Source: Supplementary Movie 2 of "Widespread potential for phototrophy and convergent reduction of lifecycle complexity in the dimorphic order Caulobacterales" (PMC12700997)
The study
The authors compare genomes across the Caulobacterales, the order that includes the model bacterium Caulobacter crescentus. They also film single cells of three species (Phenylobacterium immobile, Escherichia coli and C. crescentus) through two rounds of division and track the daughter cells by hand.

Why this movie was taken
It is the E. coli recording in that three-species set, included for comparison. Strain MG1655, no treatment, growing at 37 °C on a 1% agarose pad made with LB medium, under a sealed coverslip. Phase contrast with a 100× oil objective; there is no fluorescent marker, and cells look dark on a grey background. Panel a (upper left) shows one cell, the one used in a main figure; panel b (right) shows three additional cells. The black area below panel a is empty layout. Images were aligned to correct for drift. One frame every 20 s; the printed clock (h:min:s) runs from 00:00:00 to 02:13:00. Played at 30 frames/s. Scale bars 1 µm.

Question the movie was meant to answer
After a cell divides, when does each of its two daughters divide again, and how do the two times compare?

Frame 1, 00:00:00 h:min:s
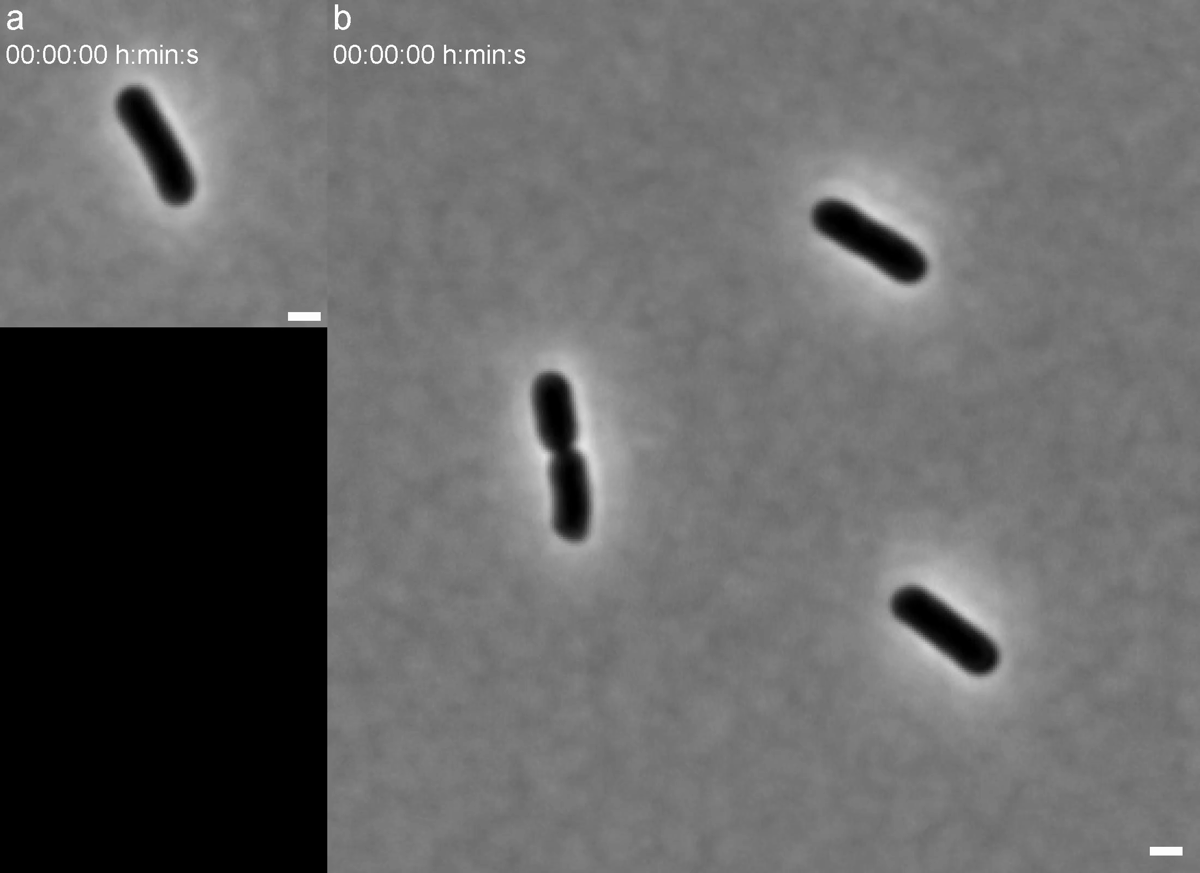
These *E. coli* are rod-shaped cells that grow by inserting new peptidoglycan along their side walls, lengthening at nearly constant width. From other work, FtsZ assembles a ring at midcell, where the Min system and nucleoid occlusion allow it, and the ring directs the septal wall synthesis that pinches the cell in two. Each daughter inherits one old pole and one new pole made at the septum. Unlike *C. crescentus*, whose swarmer daughter must differentiate before replicating, *E. coli* has no obligatory specialised daughter. In rich LB at 37 °C its replication rounds can overlap, so both sisters can probably start their next cycle at once. The movie tests whether they also divide again at similar times.

The cells are at different cycle stages. The single cell in panel a and two in panel b are smooth rods about 4 µm long with no clear constriction, so they are still elongating; an FtsZ ring could already be present but would be invisible without a label. The fourth cell is at the end of division: a deep midcell cleft separates two halves of roughly 2.5 and 2.8 µm. They still touch, and phase contrast cannot show whether their cytoplasms are already sealed apart. The near-medial cleft suggests that the sisters start with similar size.

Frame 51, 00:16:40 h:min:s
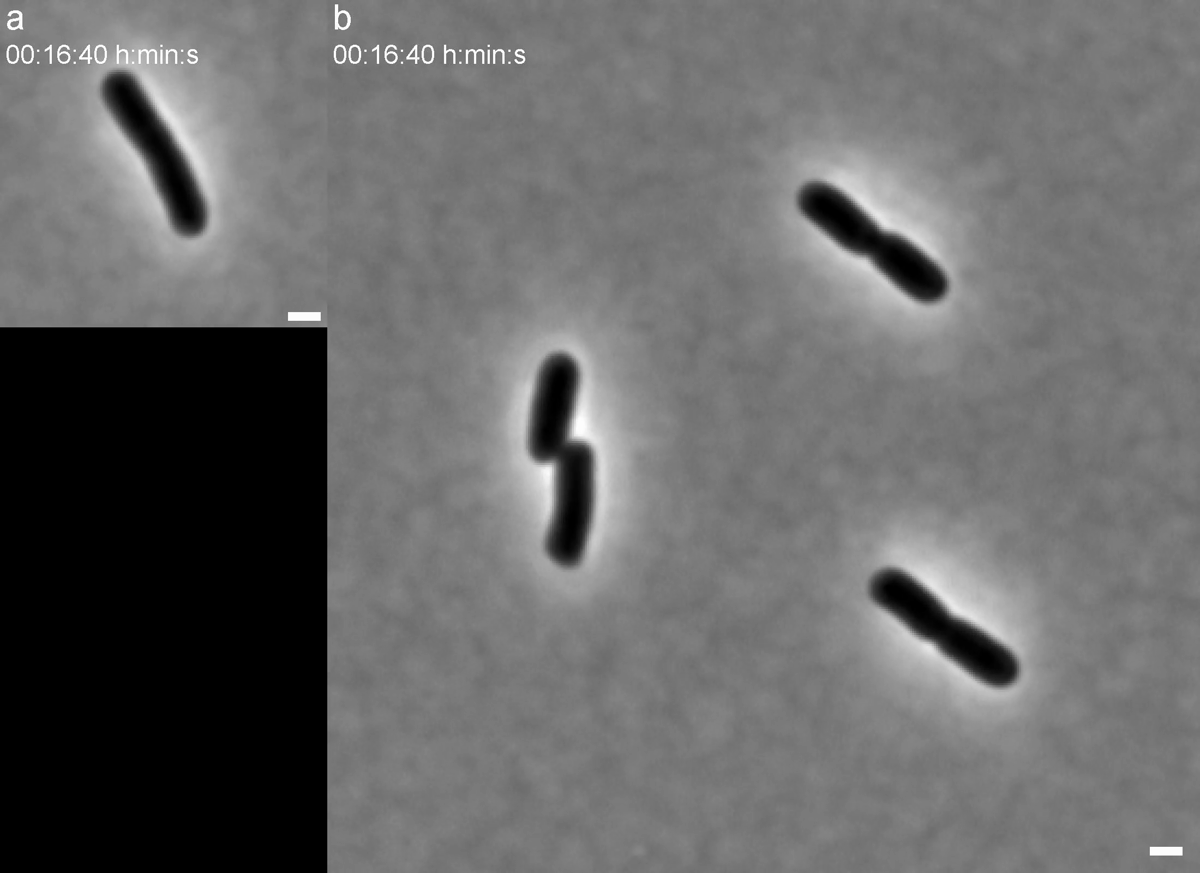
The sisters from the earlier division have separated and are both already growing. By about 8 min their new poles had slipped past each other, so the envelope no longer holds them end to end; elongating against each other on the pad probably drove the slip. Since the start they have lengthened from roughly 2.5 and 2.8 to 3.5 and 4.0 µm, about 40% each, with no obvious lag in either one.

The other cells grew by a similar fraction, from just under 4 to about 5.4 µm, consistent with a length-doubling time near 35 min. In panel b the upper-right cell shows a shallow midcell waist by 6–8 min that is now a deep cleft, while the lower-right cell pinches only from about 11–14 min. Their divisomes are presumably now building septal wall as the flanks keep elongating. The panel a cell, equally long, has no clear constriction, so length alone does not predict constriction onset among these few cells.

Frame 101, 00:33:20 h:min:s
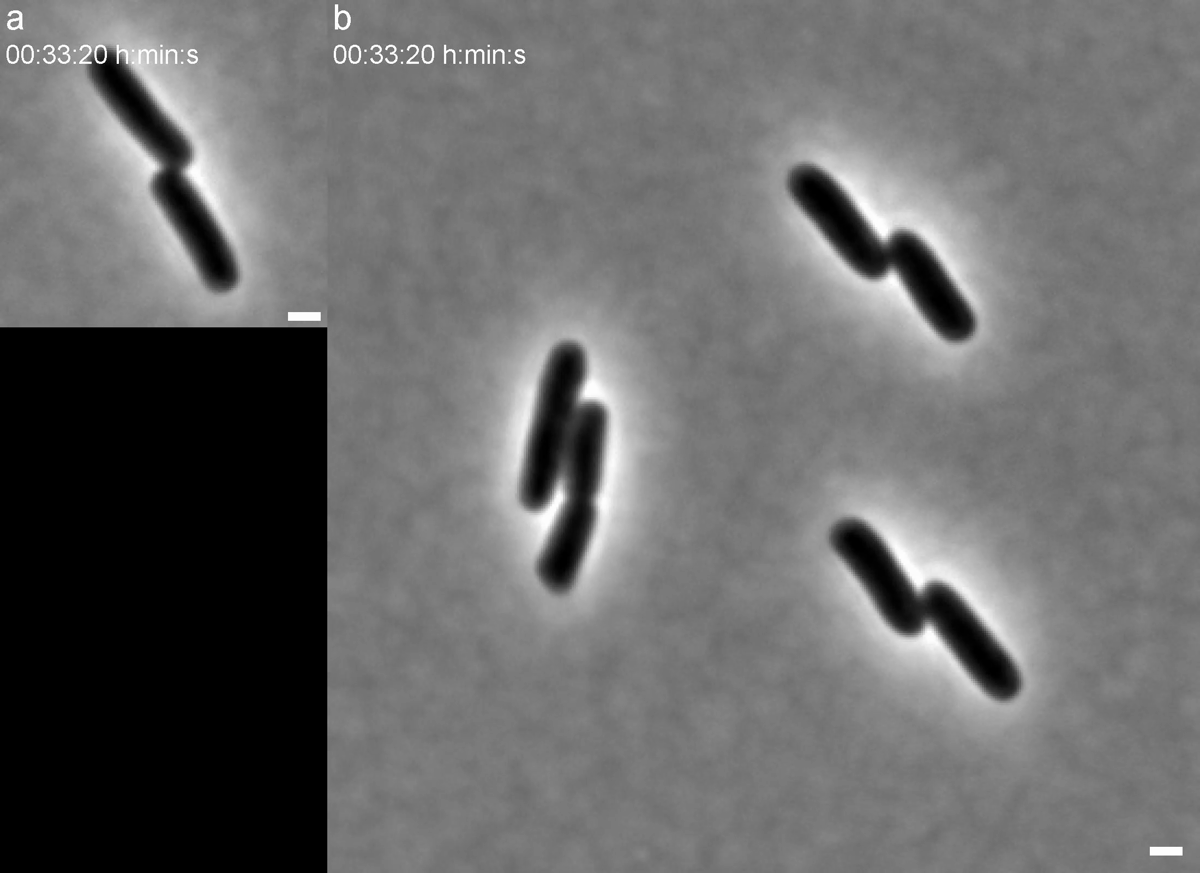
All three remaining first-round cells now appear to have divided, and one of the original sisters is well into the next division. In panel b, both right-hand pairs hinge at the septum from about 25 min, and their new poles are offset by 30–33 min. The panel a cell, last to pinch, goes from a faint waist at about 22 min to offset poles at 33 min. Septal wall synthesis and probably amidase cleavage complete the split while the daughters elongate.

In the older pair, the sister that was longer at birth shows a waist by 28–31 min and a deep near-medial cleft now, at about 5.9 µm. The other, about 5.4 µm, has at most a hint of one. Both grew by a similar 50–60%, so a size difference at birth could explain the lag without different growth rates. This growth implies a doubling time nearer 26 min than the earlier 35, perhaps because cells have adapted to the pad.

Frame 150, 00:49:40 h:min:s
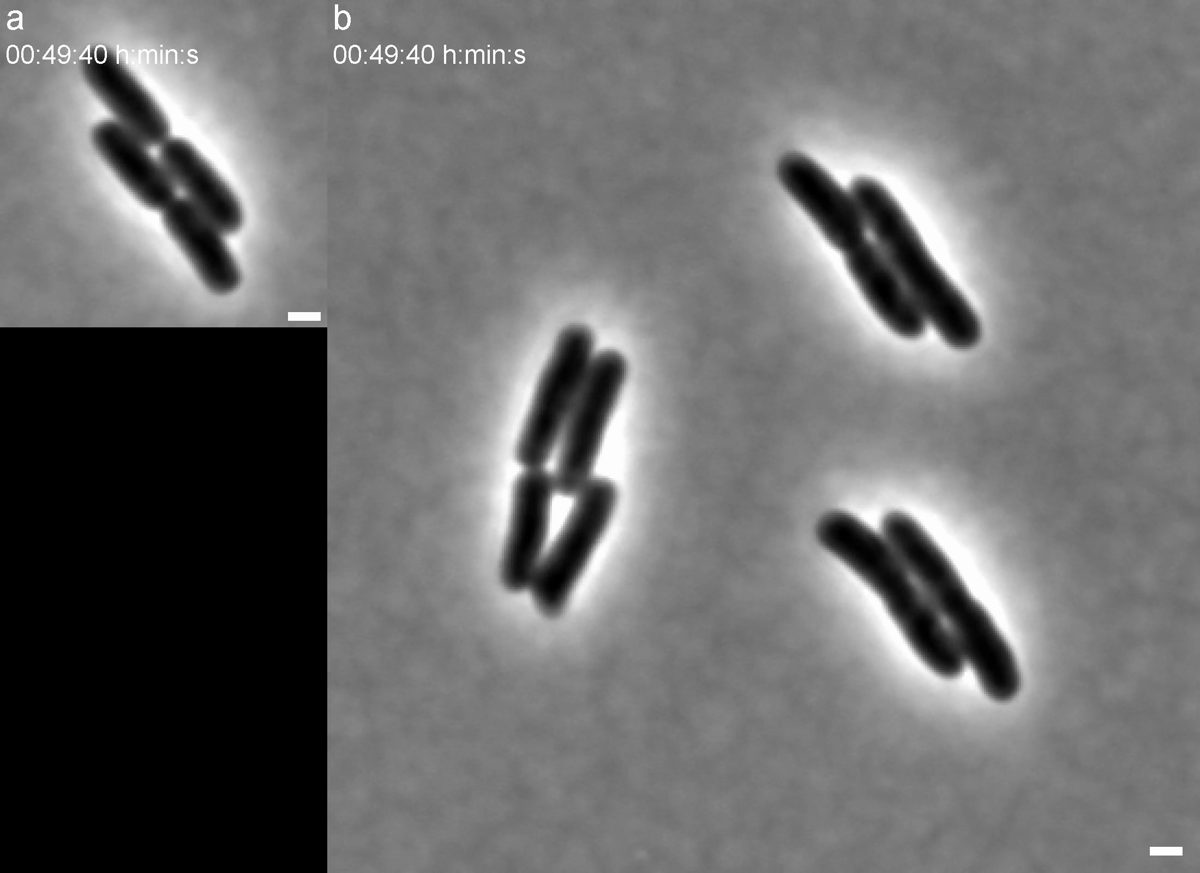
The sisters are finishing their second cycle, and synchrony varies by family. In panel a both sisters pinch almost together: one has a cleft by 44 min, the other by 47, and four similar cells result. These sisters were already about 4 µm long when they parted, so their mother's late division may have left them with replication and segregation well advanced, shortening the wait.

In panel b's oldest family, the late sister shows a waist only at about 44 min, some 13–16 min after the other. It is then about 7 µm long, and it splits unevenly into roughly 4.6 and 3.7 µm. It passed the 5.9 µm at which its sister was deeply cleft, so the small size difference at birth cannot explain the whole lag. Growth was similar, so delayed segregation or divisome activation is more likely.

In the upper-right family one sister is clearly cleft and the other is not; in the lower-right both show waists. As they elongate, sisters slide alongside each other, packing into paired files.

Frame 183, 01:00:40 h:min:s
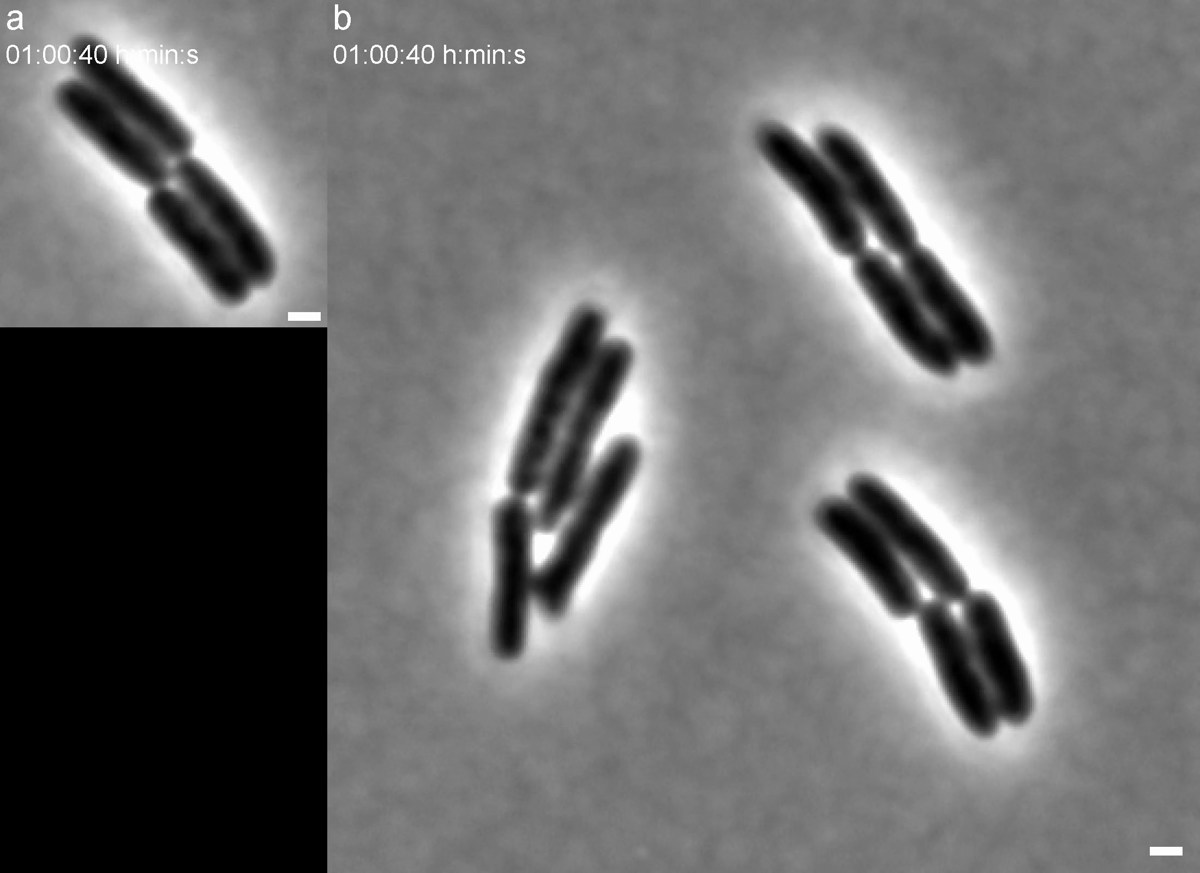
The last of the second-round divisions is finishing, so the sister comparison is nearly complete. In the lower-right family both waists become clefts by about 53-55 min, nearly together, and new poles are offset by 57. In the upper-right family the late sister shows a clear waist only near 57 min and a deep cleft now, roughly 10 min behind its sister. It has reached nearly 9 µm; its sister was already cleft at about 7. As in the oldest family, the late sister outgrew the length at which the other pinched, so constriction timing probably varies independently of elongation. Synchrony thus ranges from minutes to about a quarter hour, with no specialised daughter needed to explain it.

Growth does not pause. The oldest family's unevenly born pair stays unequal, now about 6.0 and 4.8 µm, as expected if both elongate exponentially at one rate. Panel a's cells slide into a two-by-two array.

One old pole is becoming abnormal. It belongs to the early sister's outer daughter in the oldest family, was already broad and angular, and now has two lobes with a notch between them. Wall growth has probably been misdirected there, starting a branch.

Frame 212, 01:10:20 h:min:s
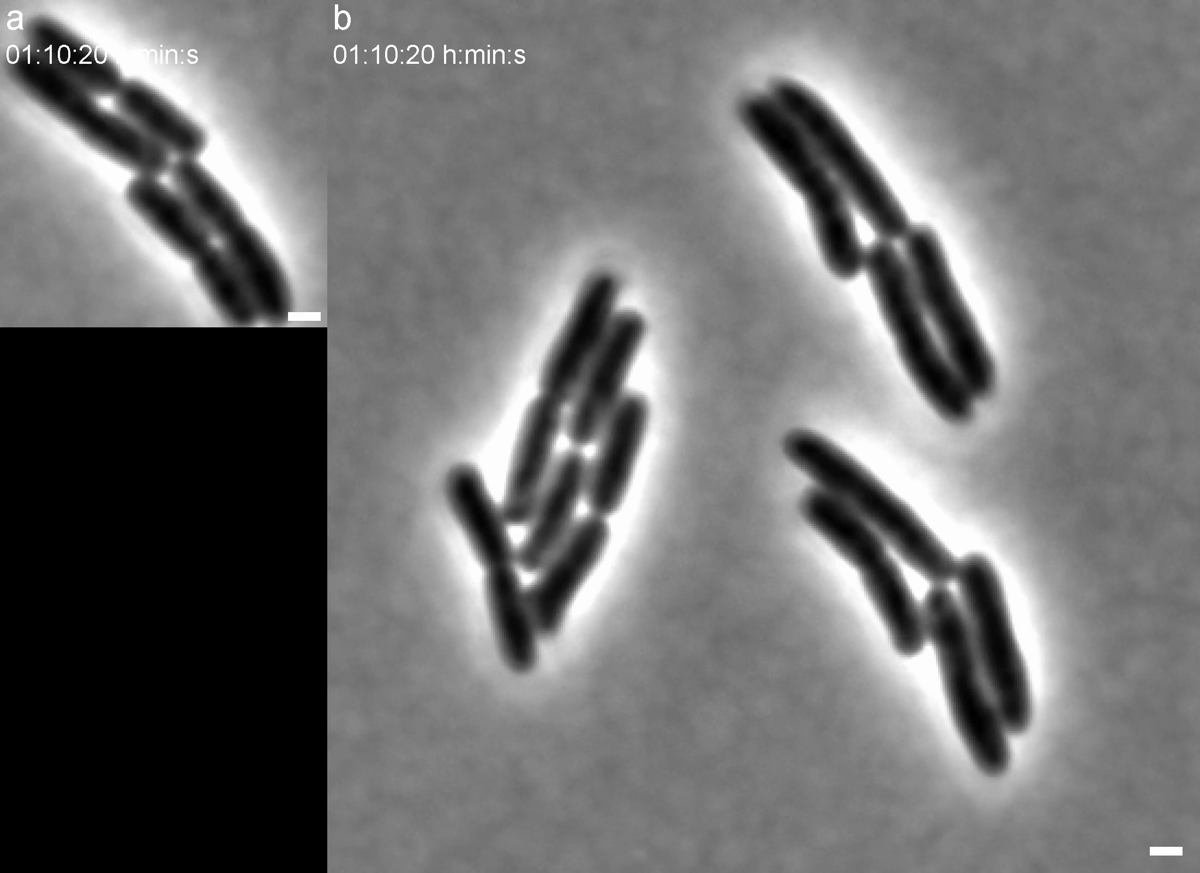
The second round is complete, and the oldest family is already in a third, its four cells becoming eight compartments. The equal pair clefts first, by about 62-65 min. The uneven pair follows: its longer member by about 67-68 min, and the shorter one, which reaches only about 6.5 µm, between 68 and 70 min. It still hinges at its septum, so sealing is uncertain. Here the smaller-born cell does divide later, though only by a few minutes.

The late sister's daughters have largely caught up, pinching some 20 min after their mother split, against about 30 min for the early sister's. A delayed septum probably leaves DNA replication and growth running, so daughters are born larger and further advanced, shortening their cycle and limiting drift.

In panel a one cell has divided and a second is deeply cleft, about 25 min after the previous round. In the younger families waists appear in only some cells. The shortest cell of the oldest family is also pushed outward, probably by its neighbours' elongation.

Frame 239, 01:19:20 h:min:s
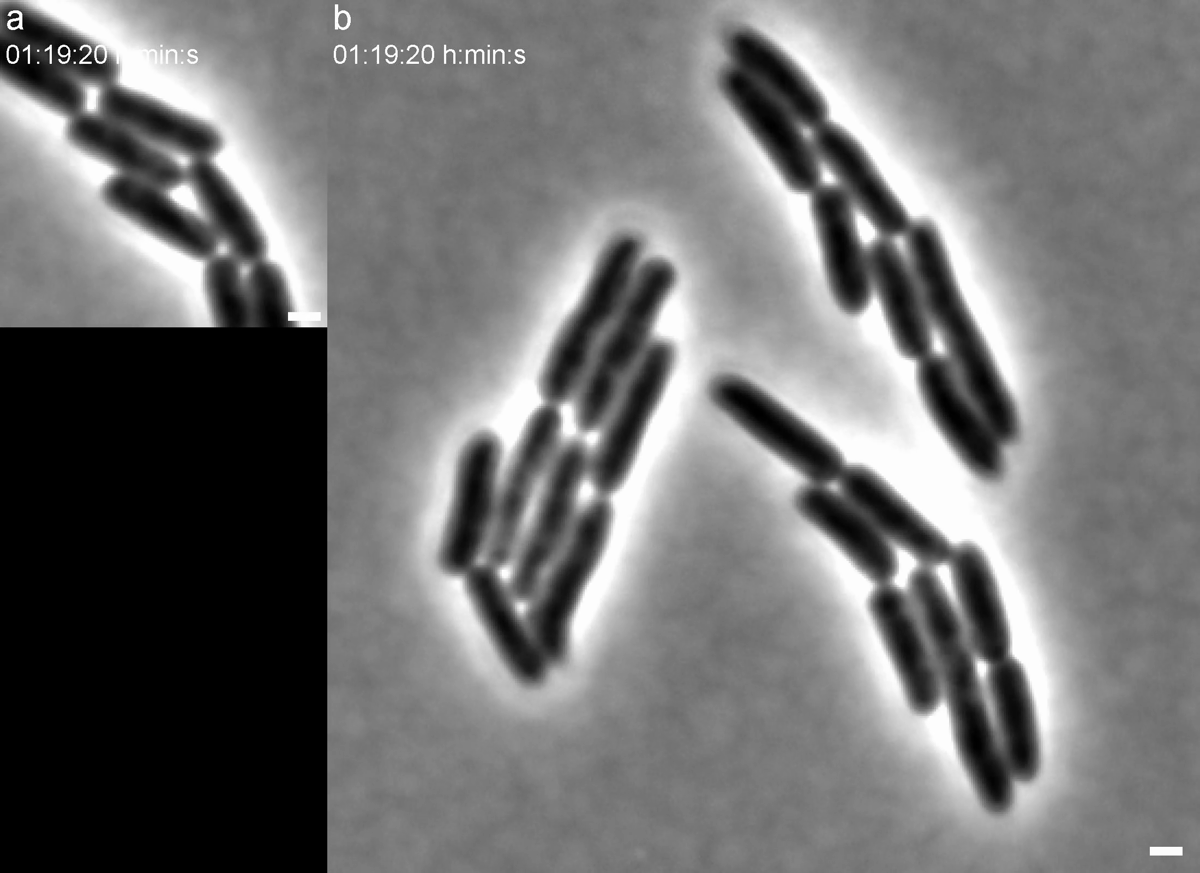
The third round now sweeps through the younger families, so all four lineages have moved from four cells toward eight. In panel a the remaining cells have split, leaving eight, some partly outside the crop. In the lower-right family three cells complete clefts between about 73 and 76 min, while the fourth, about 7.5 µm long, is still constricting. It was longer than one neighbour that split first (roughly 6.1 against 5.4 µm at 70 min), again suggesting that length alone does not set divisome timing. The upper-right family also has one straggler, about 7 µm long, with at most a faint waist.

The oldest family's cells meanwhile elongate by about 30% in 9 min, and shallow waists in the top pair suggest that a fourth round is starting. The shortest cell's daughters fold at their septum as the outer one swings flush with the file. Growth and neighbour contact probably drive this rotation, which supports nearly complete separation, though a remaining envelope link cannot be excluded.

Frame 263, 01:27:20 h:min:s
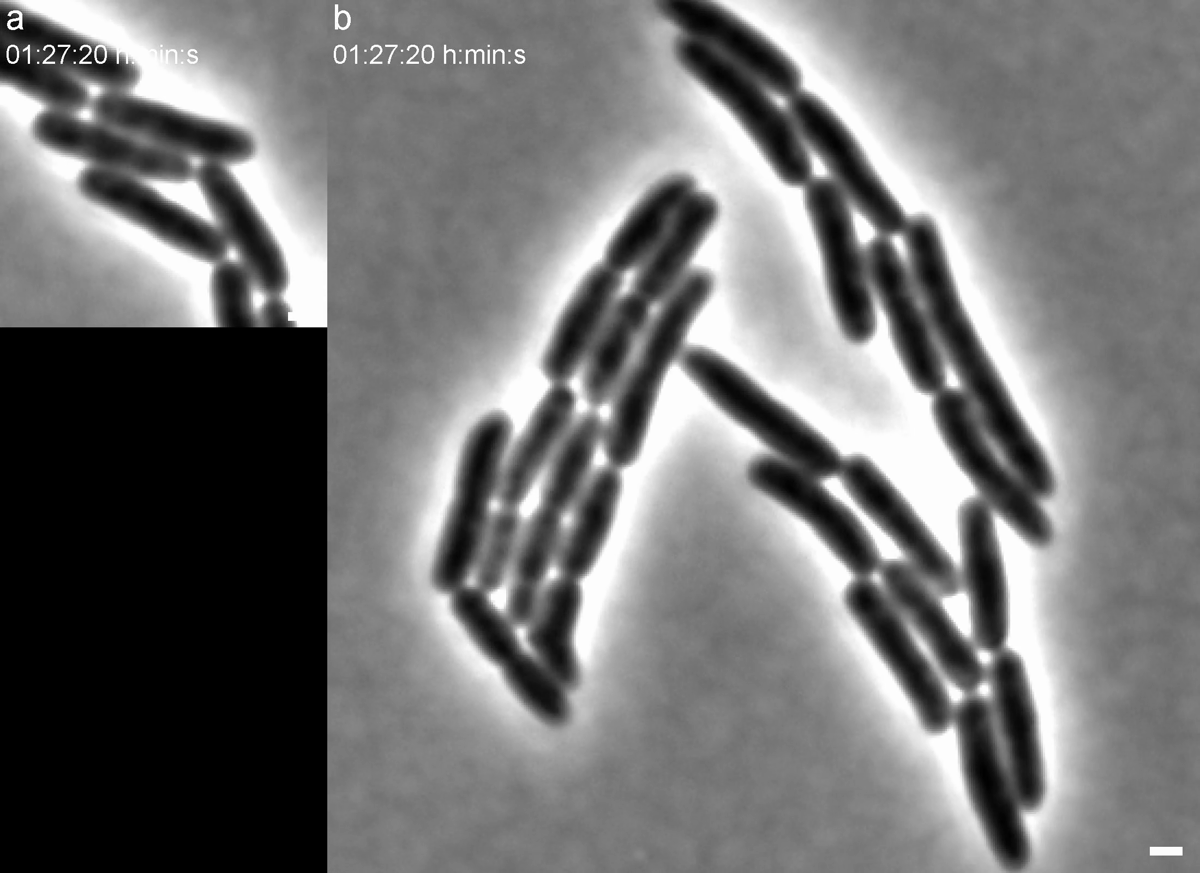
The oldest family is now carrying out its fourth round of division, about 20-25 min after the third. Five of its eight cells have gained deep clefts: the top pair, the two central cells and the cell at their flank. That flank cell inherited the two-lobed old pole, and its lower daughter now carries both lobes; one has lengthened into a short side arm, so the daughter looks bent and wedge-shaped, and no septum is visible between the lobes. The two daughters of the earlier smallest cell trail at about 5.4 and 4.9 µm, with no clear cleft in one and only a waist in the other. Their late birth probably explains much of this. Another cell, about 6.4 µm long, also remains uncleft. The palest inner cells probably reflect neighbours' phase halos, not lost contents.

The lower-right straggler has split, completing that family's third round. The upper-right straggler has no clear cleft at about 9 µm, although it grew roughly 25% in 8 min, so its delay lies in septation rather than elongation.

Elongation also carries the lower-right family's outermost cell into contact with the oldest family by about 83 min, joining separate lineages into one crowded patch.

